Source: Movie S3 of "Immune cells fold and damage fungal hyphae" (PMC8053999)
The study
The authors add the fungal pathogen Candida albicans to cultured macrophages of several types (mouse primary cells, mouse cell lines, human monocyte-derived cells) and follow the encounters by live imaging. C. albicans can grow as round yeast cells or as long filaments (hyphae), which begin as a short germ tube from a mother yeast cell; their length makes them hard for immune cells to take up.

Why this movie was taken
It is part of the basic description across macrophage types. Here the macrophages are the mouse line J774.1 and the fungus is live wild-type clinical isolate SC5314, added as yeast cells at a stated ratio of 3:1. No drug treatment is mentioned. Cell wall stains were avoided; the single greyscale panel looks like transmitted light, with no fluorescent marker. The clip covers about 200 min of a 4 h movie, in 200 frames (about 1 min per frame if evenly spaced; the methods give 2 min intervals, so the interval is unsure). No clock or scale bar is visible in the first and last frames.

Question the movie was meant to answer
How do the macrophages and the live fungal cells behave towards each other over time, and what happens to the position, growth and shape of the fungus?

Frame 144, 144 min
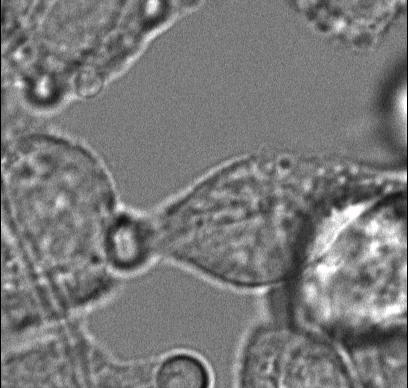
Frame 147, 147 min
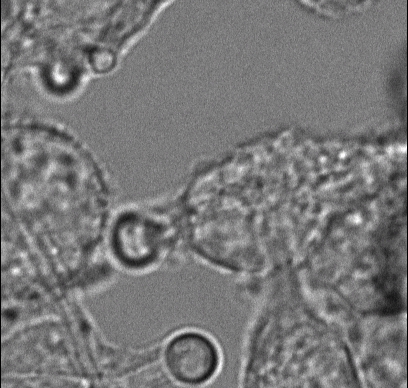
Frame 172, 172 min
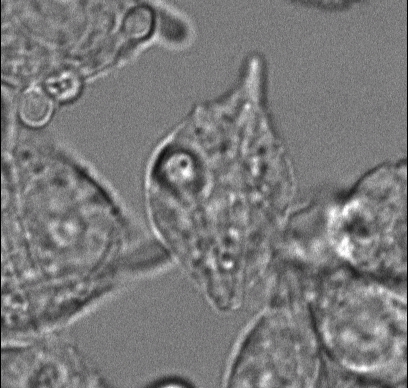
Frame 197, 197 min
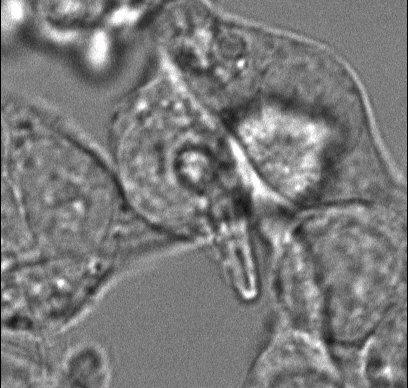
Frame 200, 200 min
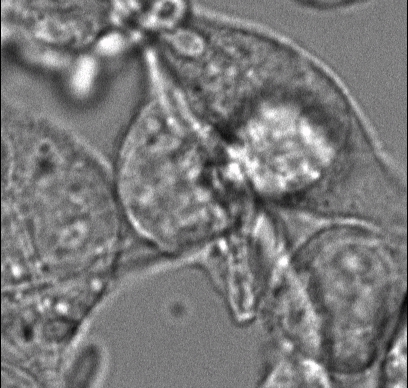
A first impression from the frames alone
The 'hairpin' may be two hyphae: the upper rod may belong to the lower neighbour's fungus, leaving the fold less secure than the notes say. At 154 min a rod projects above the central macrophage in line with paired lines from the lower neighbour's bridge. At 160 min two projections are present: a short blunt one, and a longer rod that continues down the cell's far edge toward the lower neighbour. The longer rod sits at nearly the same offset from the central yeast as the 154 min rod, so it may be the crossing hypha rather than the folded arm. The supposed lower bend later appears as a single rod, one hypha wide with a smooth closed end (197 min), which looks more like a tip than a hairpin apex. The notes followed the bend frame by frame, so folding remains possible, but arm identity decides the main conclusion, including the claimed length gain. The offset match comes from the sheets; the reassignment is inference.

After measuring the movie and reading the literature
Two fungal filaments cross, but the fold holds
A second fungal filament, probably a neighbouring macrophage's, pokes across the central cell for a few minutes, but in this one event it ends as a small stub, while the long upper rod is a different filament that swung in from the right and most likely belongs to the central fungus.

What cannot be settled comes first: without coloured strains or 3D data, and with the tip off-frame or hidden from about frame 104 to 155, no test here proves which fungus owns each arm. Everything below is one event in one movie.

The reader asked whether the rod above the central macrophage is the neighbour's filament rather than the folded hypha. The description is largely right. A hypha-width rod rises from frame 149, roughly in line with the lower neighbour's bridge, and the offset match exists: (128,-153) px at 154 against (118,-146) px at 160.

The match is a coincidence. Frames between the reader's sheets show the short rod and a separate long arm together in all 14 frames from 155 to 168. The short rod, tracked forward, becomes the upper-left nub. The persistent rod, tracked backward to 158 and followed by eye to 156, leads to the arm from the right. In six frames compared, the tips were 59-108 px apart. This is seen, and it nearly meets the reader's own refutation test; the short rod shrinks to a nub rather than vanishing.

That the long arm is the central yeast's hypha is inferred. Its hypha had pointed right since frame 72. Yeast-to-corner length stays at 137-149 px while the angle closes from 111 degrees to about 22. The outer limb measures 213-227 px during the swing and 259-273 px later, so some lengthening is possible, though focus or tilt may add. Four walls cross the lower cone at 180. A limb is visible between yeast and corner at 155-159.

Some results went against this or were blank. Trackers failed at 155-157. An automatic outline missed the long arm there. Straightened strips followed the arm to the corner but did not resolve clean walls from yeast to corner, nor a continuous rod from nub to bridge. I lowered both ownership claims: 85% for the central hypha, 75% for the neighbour owning the short rod. At 196-200 the cone is one rod wide, as the reader said. A hairpin in Movie S1 also ends as a narrow blunt rod, but stacked limbs, breakage and another filament cannot be separated at the end.

The source paper, the nearest known work, captions Movie S3 as a filament being folded and shows a J774.1 fold. It does not mention the crossing filament. Folding appears in 4 of 4 other movies opened; a clear crossing in 1 of 4, away from the fold. A pivot role for the neighbour is untested and unlikely. The reassignment fails; the published fold stands.

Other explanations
(1) Reader's reading: the upper rod is the 154-min rod, the neighbour's hypha. Both rods are visible together in 14 of 14 frames from 155 to 168 and go to different fates. The only support is the offset match at one pair of frames, a coincidence as the yeast moves and the arm sweeps. About 3%.
(2) The long arm is a third fungus's hypha from off-frame right, meeting the central hypha at the corner. Against: steady yeast-corner length, closing angle, earlier rightward hypha. For: tip hidden about 104-155, and yeast-corner walls unresolved in the strips. About 10%.
(3) The lower cone holds a separate tip, not a fold apex. For: single-rod look at 196-200. Against: four walls at 180, convergence at 176 and 188; in S1 a hairpin also ends as a narrow blunt rod. About 10% for the early cone. After 192, stacked limbs, fracture and another hypha cannot be separated.
(4) The short rod is a macrophage protrusion, a branch of the central hypha or some other fungus. For: no continuous rod from nub to bridge at 176-184. Against: smooth hypha-width end, alignment with the bridge at 150-154. About 25%.

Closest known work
Nearest, opened: PMC8053999 (the source). Same: macrophages fold engulfed hyphae, and Movie S3 is captioned as such. Differs: no mention of the crossing hypha. Left as new: only a note that a second hypha crosses this cell, which is a reading caution, not a finding.
PMC10581180 (opened, keyword passages): Cx43 and phagosome repair support hyphal folding; different question.
PMC12998087 (opened, keyword passages): rat alveolar macrophages bend long silver nanowires during uptake; inert fibre.
PMC3305454 (not opened, abstract opening only): video staging of Candida uptake.

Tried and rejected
Forward template track of the long tip from 156 (locked on image edge) and backward track before 158 (drifted off tip), a check. Automatic outline of upper projections (texture threshold missed the long arm at 155-157 and 160; it found the short rod and other bumps), a check: no use as a test. Straightened strips: support the arm running to the corner, do not resolve yeast-to-corner walls at 156-159 or nub-to-bridge continuity. Wall spacing alone: changes with focus, so only peak counts in the cone were used. Pivot idea: no repeat in S2, S4 or S5. S4 after about frame 360 appears to replay the earlier sequence (similar but not shown identical) and was not counted twice.

